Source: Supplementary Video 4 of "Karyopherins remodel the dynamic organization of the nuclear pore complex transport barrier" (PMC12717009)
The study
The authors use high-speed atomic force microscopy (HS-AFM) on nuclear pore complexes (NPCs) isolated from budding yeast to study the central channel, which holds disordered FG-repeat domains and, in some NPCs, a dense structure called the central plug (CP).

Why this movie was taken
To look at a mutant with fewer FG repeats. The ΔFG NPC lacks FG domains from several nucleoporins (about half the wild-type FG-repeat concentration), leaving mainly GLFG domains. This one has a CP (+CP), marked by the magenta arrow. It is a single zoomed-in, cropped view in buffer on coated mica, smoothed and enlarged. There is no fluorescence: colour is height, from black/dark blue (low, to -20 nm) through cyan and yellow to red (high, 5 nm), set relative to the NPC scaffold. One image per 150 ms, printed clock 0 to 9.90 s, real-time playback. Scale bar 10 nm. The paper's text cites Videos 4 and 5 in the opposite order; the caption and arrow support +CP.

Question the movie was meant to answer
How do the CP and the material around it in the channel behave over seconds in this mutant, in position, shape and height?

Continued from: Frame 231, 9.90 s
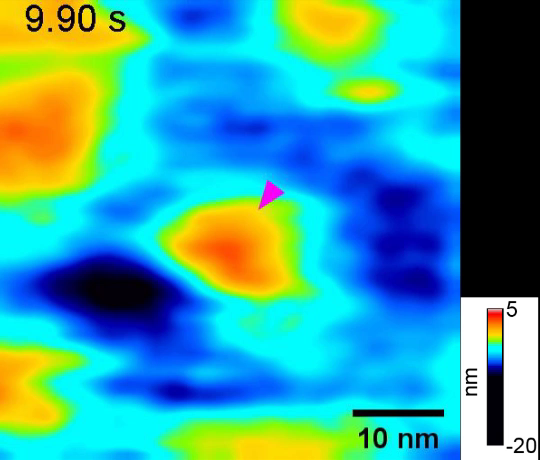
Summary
Folded nucleoporins form the pore's scaffold. Disordered FG chains, here mainly GLFG, fill its channel and probably hold the plug through many weak, reversible contacts. With no energy supplied, motion should be mainly thermal, perhaps with some tip pushing.

The plug began as a compact mass about 13 nm across (0.00 s) and repeatedly shifted several nanometres, broadened, split into lobes or patches and became compact again. Its peak could fall or rise by 2-3 nm between successive images: it dipped at 0.30, 2.10, 2.85, 3.15 and 6.75-6.90 s and was tall at 2.25, 3.00, 5.10-5.25 and 7.35 s. At 7.65 s its raised profile almost vanished. A small raised mass returned at 7.80 s, but until 9.00 s the plug stayed mostly lower, smaller and 3-4 nm toward the large scaffold domain, with one brief return at 8.25 s. It recovered its height and place at 9.15 s. At 9.90 s it was a wedge about 15 nm wide, still in the channel.

Around it, low ground on most flanks opened and refilled within one to a few 150 ms images. One flank differed: its pit shrank to a small remnant at 5.85 and 7.95 s, yet some of it lay about 6 nm or more below the scaffold reference in every image. The flank across from it opened most widely at 8.40-9.00 s, while the plug was displaced away from it.

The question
The movie answers it partly. The plug stays in the channel but is mobile: it moves by several nanometres, beyond scaffold shifts at 0.75, 4.95 and 8.25-8.55 s, and changes outline and height reversibly, usually within one or two images but once for about 1.5 s (7.50-9.00 s). The surrounding material is uneven. The recurrent pit shows no consistent relation to plug height: it was deep both when the plug was low (6.90, 7.65 s) and when it was tall (8.25, 9.90 s). The far flank may depend more on where the plug sits.

The movie cannot separate sinking, tilting and brief loss, or say whether low ground lacks chains or holds chains too mobile to register. The tip visits the plug for only part of each 150 ms scan, whereas FG chains in cell-like conditions are a highly dynamic, fluid phase (PMC4621360), so slower changes probably reflect many chains or the plug rather than single-chain motion. Depths below about -7 nm are unreadable. In the study's wild-type +CP movie the plug also shifts and flattens, with similar scan-line ridges, so one pore of each kind cannot show what FG loss changed.

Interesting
1. The channel has a persistent pit on one flank (for example 0.00, 1.35, 7.05, 9.90 s). Nucleoporins there may be missing or damaged, the chains sparser or more mobile, or the wall shaped differently. Uneven floors also appear in the study's wild-type and plug-free ΔFG pores, so this need not depend on the mutation or the plug. Its persistence is clear; the cause is not. Rotating the scan direction, then mapping mean height and variance against the spokes of many pores, would test this.

2. The plug almost disappears at 7.65 s, stays low and off-centre for about 1.5 s, then recovers in one image at 9.15 s. Mean rim height barely changes, so this is not a height offset. The plug may have switched between two sets of FG contacts, or cargo-like material may have become too mobile to image. Reversibility is fairly sure; the mechanism is a guess. Longer recordings at several tip forces, and karyopherins or RanGTP added to alter FG contacts, could separate these.

3. Channel material briefly bridges plug and rim, most convincingly as a thick arm at 5.25 s, gone at 5.40 s, and a bent arm at 7.05 s, gone at 7.20 s. It could be an FG bundle, with low confidence because other ridges, as at 3.60 s, were only one or two scan lines thick. Comparing trace and retrace, and deleting the remaining GLFG domains, would test it.

